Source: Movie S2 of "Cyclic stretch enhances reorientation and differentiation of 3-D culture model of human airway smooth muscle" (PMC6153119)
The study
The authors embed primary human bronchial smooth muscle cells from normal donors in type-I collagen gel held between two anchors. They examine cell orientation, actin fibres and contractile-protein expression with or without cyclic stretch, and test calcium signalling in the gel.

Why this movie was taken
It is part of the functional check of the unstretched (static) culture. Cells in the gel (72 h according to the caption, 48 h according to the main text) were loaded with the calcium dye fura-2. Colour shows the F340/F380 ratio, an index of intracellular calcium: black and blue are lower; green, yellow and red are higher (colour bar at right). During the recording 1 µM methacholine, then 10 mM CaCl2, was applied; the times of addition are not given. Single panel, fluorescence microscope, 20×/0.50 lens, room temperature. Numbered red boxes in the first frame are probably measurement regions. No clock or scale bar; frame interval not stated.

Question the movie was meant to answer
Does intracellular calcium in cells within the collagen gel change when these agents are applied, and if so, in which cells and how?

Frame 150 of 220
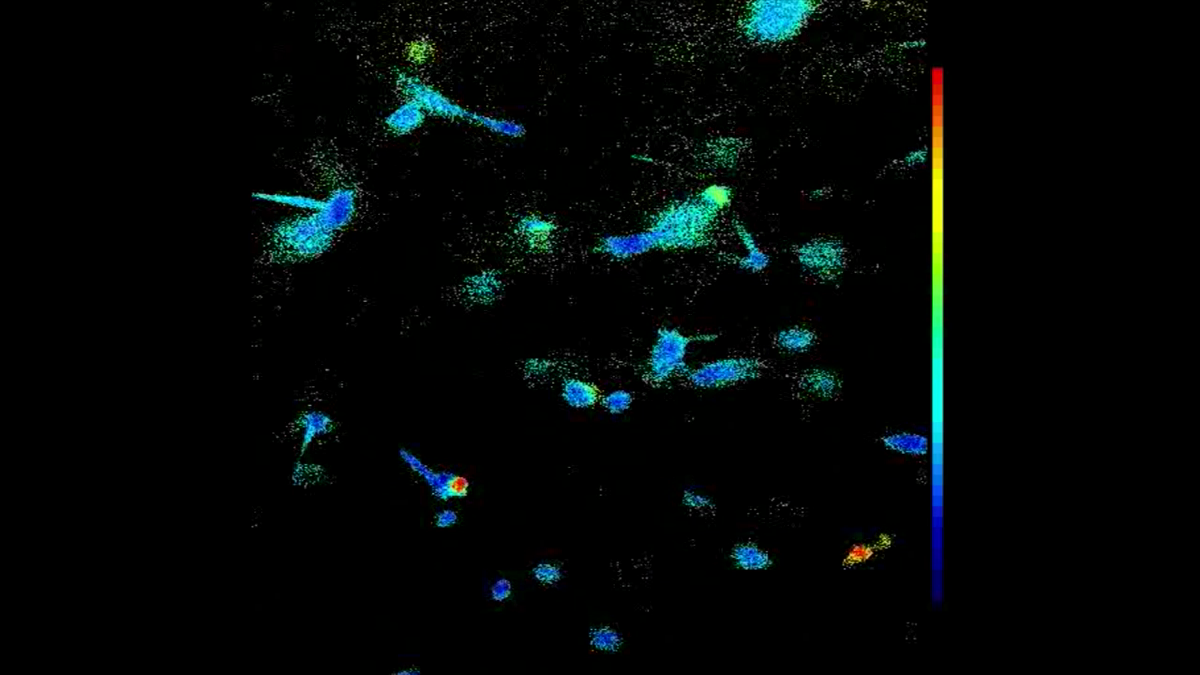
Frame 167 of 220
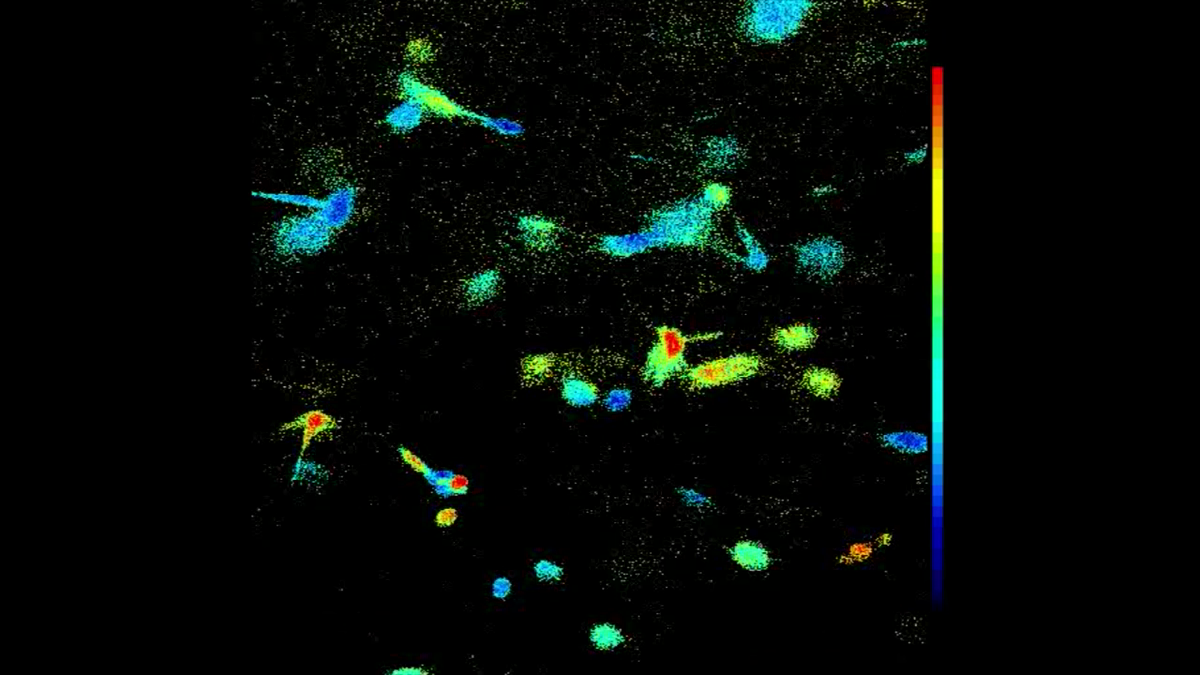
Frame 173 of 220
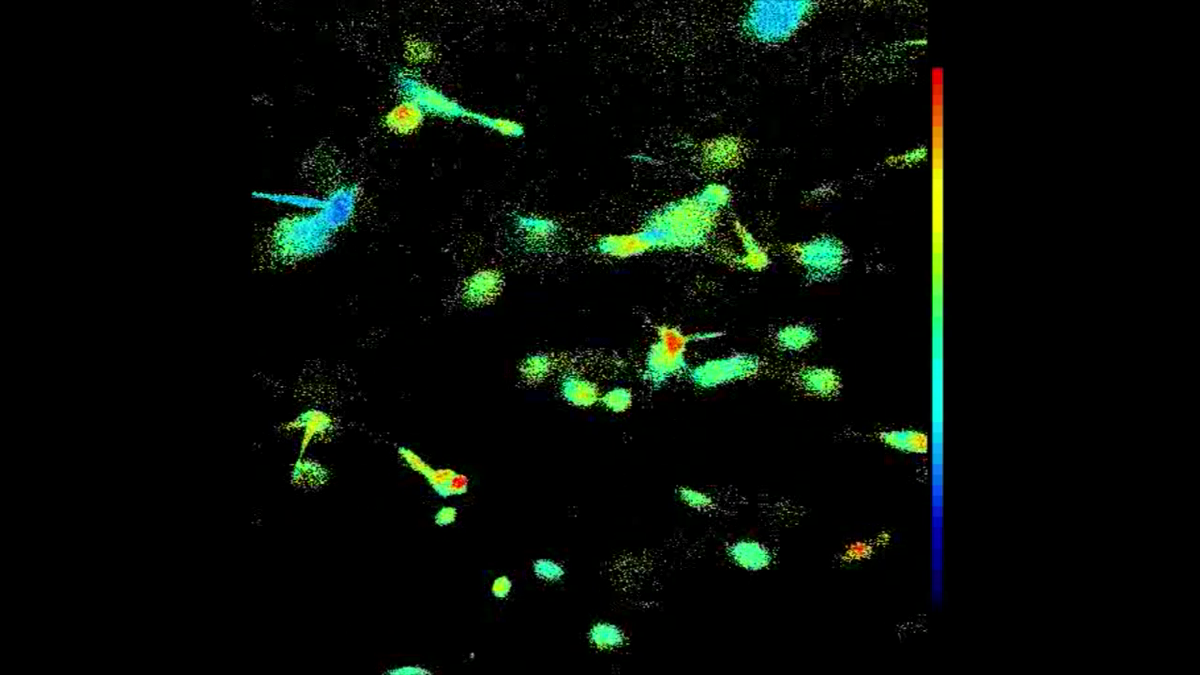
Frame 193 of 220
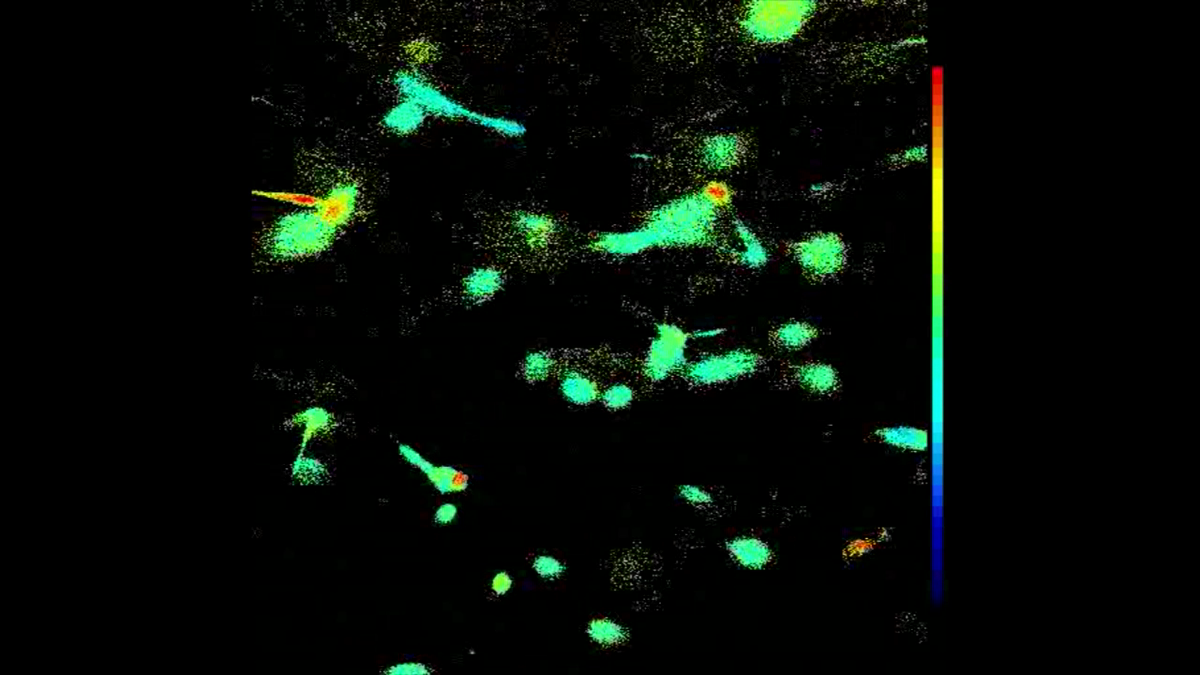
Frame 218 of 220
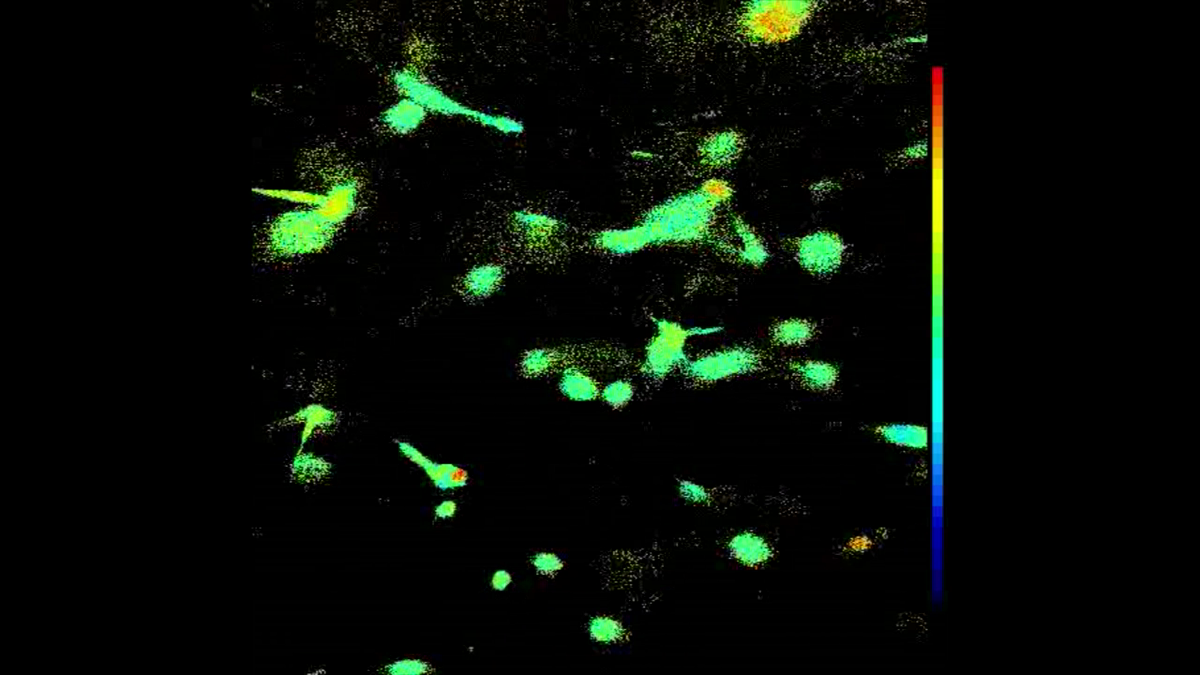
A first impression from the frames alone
The cell-laden gel shortens along one axis around the onset of the second calcium wave. Seen: the lower cells move toward the upper cells by about 1.5% from frame 122 to frame 220, almost none of it along the other axis (measured for the earlier notes). A cell enters at the lower edge from about frame 150. The first, taller wave brings no comparable strain. Inference: sustained entry may drive muscle tension on the collagen when the brief first transient does not, so this calcium movie would also hold a force readout. Salt-induced gel shrinkage, tilt or an anchor effect are real alternatives.

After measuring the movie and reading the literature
Muscle-cell gel narrows during second calcium rise
In one collagen gel of human airway muscle cells, the cells draw together along one image axis by about 1.7%, mostly after calcium chloride is added, but a slow creep had begun earlier, the strain does not track calcium cell by cell, and the movie cannot show whether the muscle, the salt or the handling caused it.

What cannot be answered comes first. The cause is untested: the paper has no dead-cell, myosin-blocked or cell-free gel given CaCl2, no second gel, and no stated anchor axis for this movie. The one causal test the pixels allow, whether cells that rise in calcium earlier also move earlier, gave no support (rho 0.29, p = 0.20, n = 21; 0.14 after removing height).

The shortening itself is real. From frame 120 to 211, 146 of 150 cell pairs well separated along the vertical axis come closer by more than 0.5% and none move apart by that much; the median is -1.70%. Along the horizontal axis 25 shorten and 24 lengthen. All pairs come from 24 cells in one gel. The tracker recovers an imposed 1.8% strain, and no single cell drives the result.

Timing is mixed. Fig. S2B places CaCl2 near frame 158. Before that, 48 of 150 pairs have already shortened by more than 0.5%, about a fifth of the total strain. Afterwards the rate rises 2.6-fold, with an interval that excludes no change. The lower field speeds up about 13 frames before the upper, but the matching calcium lag of 4 frames is not distinguishable from chance (p = 0.29).

The contrast between the two waves is weaker than first claimed. Over matched 15-frame windows the gel shortens 0.24% with methacholine and 0.52% after CaCl2. The smaller value could be tracking bias. Agent, order and duration all differ, so "sustained entry pulls, a brief transient does not" is not established.

Muscle contraction is still the likeliest single cause, at about 45%. Twelve of 13 elongated cells lie within 31 degrees of the horizontal. In this paper cells lean toward the chamber's long axis and cell-laden gels narrow across the free width, so the shortening axis is probably the free one. Solution or handling effects get about 35%, and plain creep about 15%. A front of added solution explains staggered strain without a cell-by-cell calcium link at least as well.

The paper reports no movement; all its figures were viewed, and it leaves force with calcium to future work. The nearest opened paper, PMC9485632, already shows bronchial muscle cells contracting collagen gels with carbachol. What is left as new is local strain and calcium in one record of one anchored gel, cause unproven. The deciding test is the same CaCl2 step on lysed and blebbistatin-treated gels, with beads and a recorded anchor axis.

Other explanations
1. Passive or handling effect of the added solution (salt or osmotic change, fluid drag, slip at an anchor): about 35%. For: the solution change coincides with the faster strain; a front from below would stagger the strain (lag 13 frames) without any cell-by-cell link to calcium, as found; an anchored passive gel can shrink in one axis; a uniform shift follows methacholine. Against: strain builds over minutes. My search on collagen with CaCl2 found nothing useful, so it is not excluded.
2. Slow basal contraction or creep unrelated to CaCl2: about 15% as the whole cause. For: 141 of 150 y pairs already shorten to some degree before CaCl2. Against: the rate then rises, CI excluding zero in both halves.
3. Tilt, focus or differential depth motion: about 4%. With haze in the fit, the y gradient stays -1.97 +/- 0.31 px per 100 px and haze adds -0.1 +/- 0.5; but haze and y correlate at -0.85, which limits the test. A zoom would act on both axes.
4. Mask brightening read as motion: about 1% for the main strain; it could account for all of the methacholine value.

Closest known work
Nearest, PMC9485632 (passages opened): bronchial muscle cells and fibrocytes in collagen gels; carbachol contracts both (22.5% and 13.6%), KCl contracts fibrocyte gels; imaged every 30 s for 20 min; cell-free gels do not contract; blebbistatin and Y-27632 inhibit the fibrocyte response. Same: cell-laden collagen shortens within minutes of a calcium-raising agent. Differs: free gels, whole-gel area, calcium in separate cultures. Left as new: local strain in an anchored gel in the same record as calcium, after CaCl2, cause unproven.
PMC5037370 (passages opened): smooth muscle microtissues; lysis separates cell force from matrix viscoplasticity, the control missing here.
PMC3653915 (passages opened): calcium oscillations of myofibroblasts in collagen gels; introduction separates Rho-driven from calcium-driven contraction.
Abstract only: PMC9818396, vascular muscle spheroid contraction; PMC8006428, calcium-sensing receptor in fetal airway muscle.

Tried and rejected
- Region-by-region link of strain to calcium, kept in my first draft: withdrawn. Calcium lag p = 0.29; per-cell link rho 0.29, p = 0.20.
- "Hardly any strain with methacholine": narrowed to -0.24% against -0.52% over matched windows.
- Weighted-centroid tracking: noisy for hazy and edge-cut cells.
- Focus or depth as cause: haze did not remove the y gradient.
- Edge-cut top cell as driver: -1.68% without it.
- Isotropic zoom: x strain about zero.
- Movie S1 as a control: unusable.

